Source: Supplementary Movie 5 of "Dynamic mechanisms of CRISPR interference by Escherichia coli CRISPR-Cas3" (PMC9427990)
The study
The authors rebuild the type I CRISPR system from purified parts: Cascade, a multi-protein complex carrying a guide RNA that recognises a DNA sequence, and Cas3, a helicase-nuclease recruited by Cascade. They study how these act on DNA, using biochemical assays and high-speed atomic force microscopy (hs-AFM).

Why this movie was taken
To watch single molecules with ATP present. There are no cells or fluorescent markers; brighter orange means greater height. The DNA is a 645 bp double-stranded fragment with one target site, 219 and 423 bp from its ends. Cascade was pre-assembled with the DNA on a mica-supported lipid bilayer at about 37 °C; Cas3 and ATP were added during observation. Two panels show the same field, apparently less processed (left) and contrast-filtered (right); this is inferred. Stated frame time is 0.2 s; printed clock runs from 0.2 to 145.2 s. Scan area is 150 × 150 or 200 × 200 nm (the sources disagree).

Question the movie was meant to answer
How do the protein complex and the DNA behave over time with Cas3 and ATP, and do the DNA's shape, visible length or continuity change?

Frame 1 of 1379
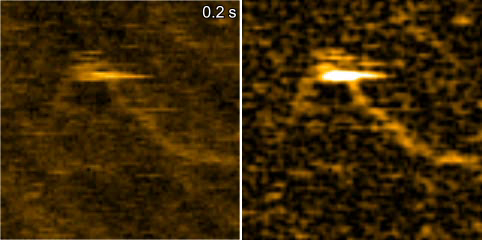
A single Cascade complex most likely sits on its target in a 645 bp DNA, with the duplex leaving it as two arms. The tall body at the apex fits Cascade, alone or already with Cas3, since a large protein assembly stands well above bare DNA. From it a thin, continuous arm runs down to the edge of the field, probably the 423 bp side (about 144 nm of B-form DNA). A fainter, shorter stretch on the other side may be the 219 bp arm, though it is barely above background. The arms diverge sharply, consistent with the bend Cascade is known to impose on its target.

In other work, Cascade recognises a PAM, pairs its guide RNA with one strand and displaces the other as an R-loop. Cas3 then docks, nicks the displaced strand and uses ATP to unwind DNA, often reeling it in while staying attached to Cascade, and cutting it. The movie tests whether that shortens, loops or breaks an arm.

At 0.2 s the long arm shows no gap within the field, so cleavage is not evident, although a single-strand nick would be invisible here. The complex is smeared along the scan lines, so it is probably mobile or pushed by the tip, and height alone cannot show whether Cas3 has bound.

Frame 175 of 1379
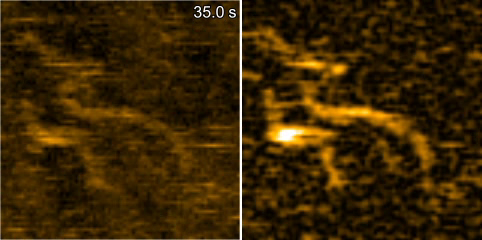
The long DNA arm briefly shortens and then regains its length, the first behaviour here that looks like reeling. The arm is long at 25–26 s, has lost about 40–50% of its visible path by 27.0 s, and is long again by 27.8–28.0 s. The authors label this "reel" and "release". If the whole 423 bp arm was visible beforehand, some 160–210 bp went in about 0.8 s, compatible with single-molecule Cas3 speeds of 89–316 bp/s [PMC7074321]. Cas3 pulling and then losing its grip would fit. The far end lifting off the membrane and settling back could look the same, so ATP-driven motion is inferred.

The tall protein body, Cascade with or without Cas3, flickers rather than leaves: it fades around 27.8 s, is tall again at 33.2 s and is down to thin streaks at 35.0 s, so it is probably mobile under the tip. The short arm, doubtful at the start, now shows clearly opposite the long one.

A second tall body appeared beside the first by about 16 s. Its own thin tail suggests another Cascade–DNA complex, though a cleaved fragment cannot be excluded. Neither the original long arm nor its short arm shows a lasting break.

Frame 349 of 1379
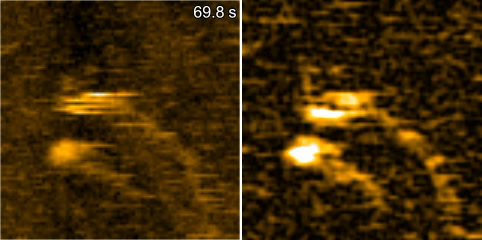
The complex shortens and releases its long DNA arm a second time, more deeply and for longer than before. At 62.4 s the arm runs far across the field. From 63.0 s it draws in, and from about 64.2 to 66.4 s only some 40% of that path remains beside the protein. It lengthens again from 67.0 s and is fully traceable at 68.8–69.8 s. The authors label these phases "reel" and "release". If the whole arm was visible at the start, roughly 250 bp disappeared over 1.2–2.8 s, or about 90–210 bp/s, again within reported Cas3 speeds.

The neighbour's tail stays traceable for most of this time, so a general loss of tracking does not explain the change. Cas3 held at Cascade and pulling DNA in, then slipping, is the simplest reading, but no loop of reeled DNA is resolved. A faint stretch that may lie beyond the shortened arm at 64.6 s keeps distal lifting from the membrane possible. The full recovery argues against a double-strand cut.

Earlier, the tall body was prominent again by 36.8 s, which confirms that its fading at 35 s was transient. It looks bulkiest near 52.4 s; Cas3 joining could do this, but so could reorientation or tip smearing.

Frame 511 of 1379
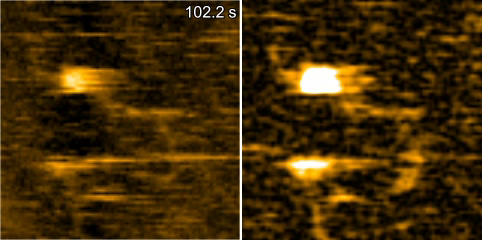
The Cascade complex, with or without Cas3, stays on its DNA through this interval, and the duplex is not progressively pulled in. Both arms are held: the short arm leaves the body as a thin strand in many frames, and the long arm swings and bends sharply while keeping about the same traced path from 80.6 to 91.4 s. The released DNA therefore remains extended instead of being reeled again at once, so the pulling activity, if that is what it was, is intermittent.

The neighbouring complex drifts up to the original and touches it at about 74.6–75.8 s, then moves off by 77 s. Such a short contact is probably a chance encounter of mobile complexes, not stable bridging. The neighbour shows two strands leaving its body at 91.4 s, which favours a second Cascade on an internal target over a cleaved fragment. It comes close to the long arm at 96.8 s and again moves away.

At 102.2 s the original protein is compact and tall, so it is probably held more firmly. Cas3 docking is possible, but its bulk has fluctuated throughout. The long arm is now patchy with a faint gap, which could be an early cut or just DNA moving under the tip.

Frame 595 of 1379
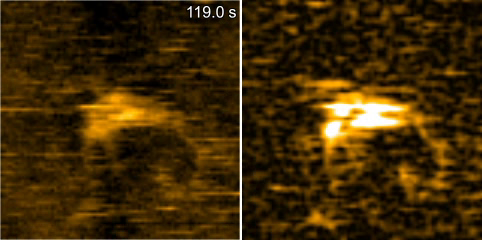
The two protein–DNA complexes end this interval in contact. They stay apart through 116.0 s, then form one tall cluster at 119.0 s, with the neighbour's tail leaving one side and the long arm the other. The approach takes under 3 s, so it is probably a chance collision of mobile complexes on the bilayer. Protein–protein binding or a Cas3 bridge is possible but would have to last.

Before that, the long arm is traceable from 105.2 to 113.6 s, so the faint gap at 102.2 s was probably not a cut. At 113.6 s a thin strand, probably the 219 bp arm, curls from the body. By 116.0 s the body lies at the end of a C-shaped strand joined, apparently, to the long arm. The complex may simply have swung round, bending its DNA back; a loop made by Cas3 pulling is less certain, because the arm has not clearly shortened beforehand.

At 119.0 s the arm looks shorter, but the cluster may hide part of it, so reeling cannot be read from this frame.

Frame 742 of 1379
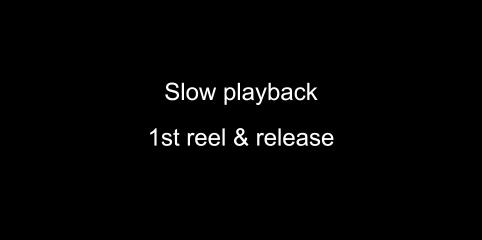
The original complex loses its long arm, and some 10 s later its DNA appears to separate into two pieces. In the cluster the arm is still traceable out to the field edge at 129.2–129.6 s. By 130.0–130.4 s it has collapsed to a short stretch beside the protein, a change the authors label "reel". A third protein crosses near the arm at just this time, so a collision or tip drag could have contributed, and the arm does not visibly extend again. From about 132.8 s the two complexes are distinct once more, arguing against stable bridging. The compact one with a single downward tail is probably the neighbour.

The original body stays tall, though streaked, until 140.2 s. It fades at 140.4–141.0 s and is gone by 141.4 s, while the authors mark "DSB". One thin, curved strand then remains next to the neighbour, and another lies more than 50 nm away. Cas3 cutting both strands and the complex releasing its products fits this well. The second strand reaches its new place within a scan or two, so its origin is inferred, and dissociation of Cascade could add to the change.

From about 143.4 s everything in view shifts together, so the neighbour's move to the field edge is not its own migration. A title card then announces a replay of the "1st reel & release".

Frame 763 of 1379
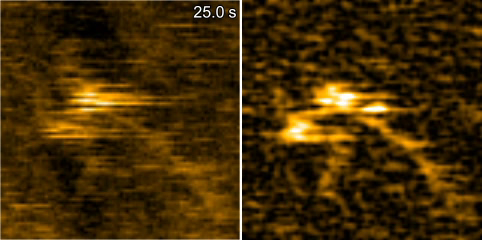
The movie has gone back to 25.0 s to replay the first reel, so the complexes have not re-formed after the DNA separated. The original Cascade complex, possibly with Cas3, still holds its long DNA arm. The arm leaves the body without an obvious break and runs far across the field as a nearly straight strand. Its traced path is about 95 or 127 nm, depending on which scan size is right, so most of the 144 nm expected for 423 bp is visible. That makes it a usable baseline for the shortening that began about a second later in the first pass.

The neighbouring complex lies very close, with a faint tail and a thin ridge toward the first body. The ridge could be a short stretch of DNA or smear between two mobile proteins, so it does not establish a bridge. Both bodies are broken into streaks, so they are moving during the scan, and Cas3 docking cannot be read from their bulk.

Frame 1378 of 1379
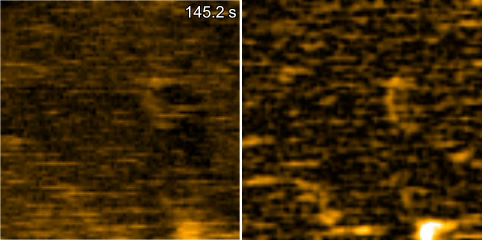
The slow replays show the same molecule pulling and releasing its DNA twice, then losing it, which fits Cas3 reeling that slips before it ends in a cut. In the first, the arm shortens from 26.2 to 27.0 s and is long again by 28.0 s. In the second, it draws in from 63.0 s, stays at about 40% of its former path until 66.4 s, and recovers from 67.0 s. In the third, labelled "Reel & DSB", it collapses between 129.6 and 130.4 s and does not return. Shortening over successive 0.2 s scans, held for about 2 s in the second case, is more than random swinging. The replays repeat the same data and add no independent evidence.

At 140.4 s the authors mark a double-strand break. The tall body fades over the next second, leaving two thin strands. The one beside the neighbour is curved at 142.4 s, with a path roughly half that of the full long arm.

The field then shifts, and the replay ends at 145.2 s with a short curved strand of about 33–44 nm, or 100–130 bp if B-form. It sits where the more distant piece would be after the shift, so it is probably a cleaved fragment or its well-held part. The tall protein at the field edge is almost certainly the neighbour. Detachment without cutting explains two separate strands less well, but Cas3 itself is never identified.

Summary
Cascade uses its guide RNA to open and bend target DNA. In other work, it then recruits Cas3, which nicks the displaced strand and uses ATP to move along DNA at 89–316 bp/s; when Cas3 stays tied to Cascade, this can reel the DNA in [PMC7074321]. Here one tall protein body, probably Cascade with or without Cas3, holds a long and a short DNA arm. A second protein–DNA complex appears beside it by about 16 s. The long arm shortens and recovers twice: at 26.2–28.0 s it loses about 40–50% of its visible path, and at 63.0–67.8 s about 60%, staying short for roughly 2 s. Between and after these events it swings at nearly full length. The two complexes touch briefly at about 75 s, cluster at 119.0 s, and are distinct again by about 133 s. The arm collapses a third time at 129.6–130.4 s and does not recover. At 140.4–141.4 s the tall body fades and the DNA appears as two separate strands, which the authors mark as a double-strand break. The first pass runs to 147.8 s; the slow replays end at 145.2 s.

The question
The movie largely answers this for the DNA's shape, length and continuity. Visible length falls and recovers twice (27.0 and 64.2–66.4 s), then falls for good (from 130.0 s), and continuity is lost near 140.4 s. The apparent speeds, about 90–260 bp/s if the whole 423 bp arm was visible, match known Cas3 translocation. Cas3 pulling, slipping and finally cutting is therefore the best reading. It remains an inference: Cas3 is not identified, no loop of reeled DNA is resolved, and an arm lifting off the membrane would also look short. The third collapse is the least secure, because another protein crosses near the arm. Two other recordings in this study show shortening followed by separation, but no recording I compared lacks only ATP or Cas3. In a further one, deliberately strong tip force removed the tall protein but left the DNA continuous, so tip-driven detachment alone explains two separate strands less well.

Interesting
1. The arm is released twice before it is lost. Cas3 may slip back when it loses its grip on the strand, or the arm may detach from the membrane and resettle. I favour slipping, with moderate confidence. Comparing how often and how deep these events are with ATP, without ATP, and with a Cas3 ATPase mutant would test it.

2. The complexes cluster at 119.0 s, a third protein passes at 129.8–130.6 s, and the long arm collapses at that moment. Collision, tip drag or a final reel could each explain it. Confidence is low. Repeating at lower complex density, with varied tip force, would separate them.

3. After the break, one curved strand keeps roughly half of the long arm's path, and the other shows only about 33–44 nm at 145.2 s. They could be cleaved fragments, partly single-stranded DNA, or the held parts of longer pieces. Nuclease-dead Cas3, end-labelled DNA and sequencing of product ends would test this.

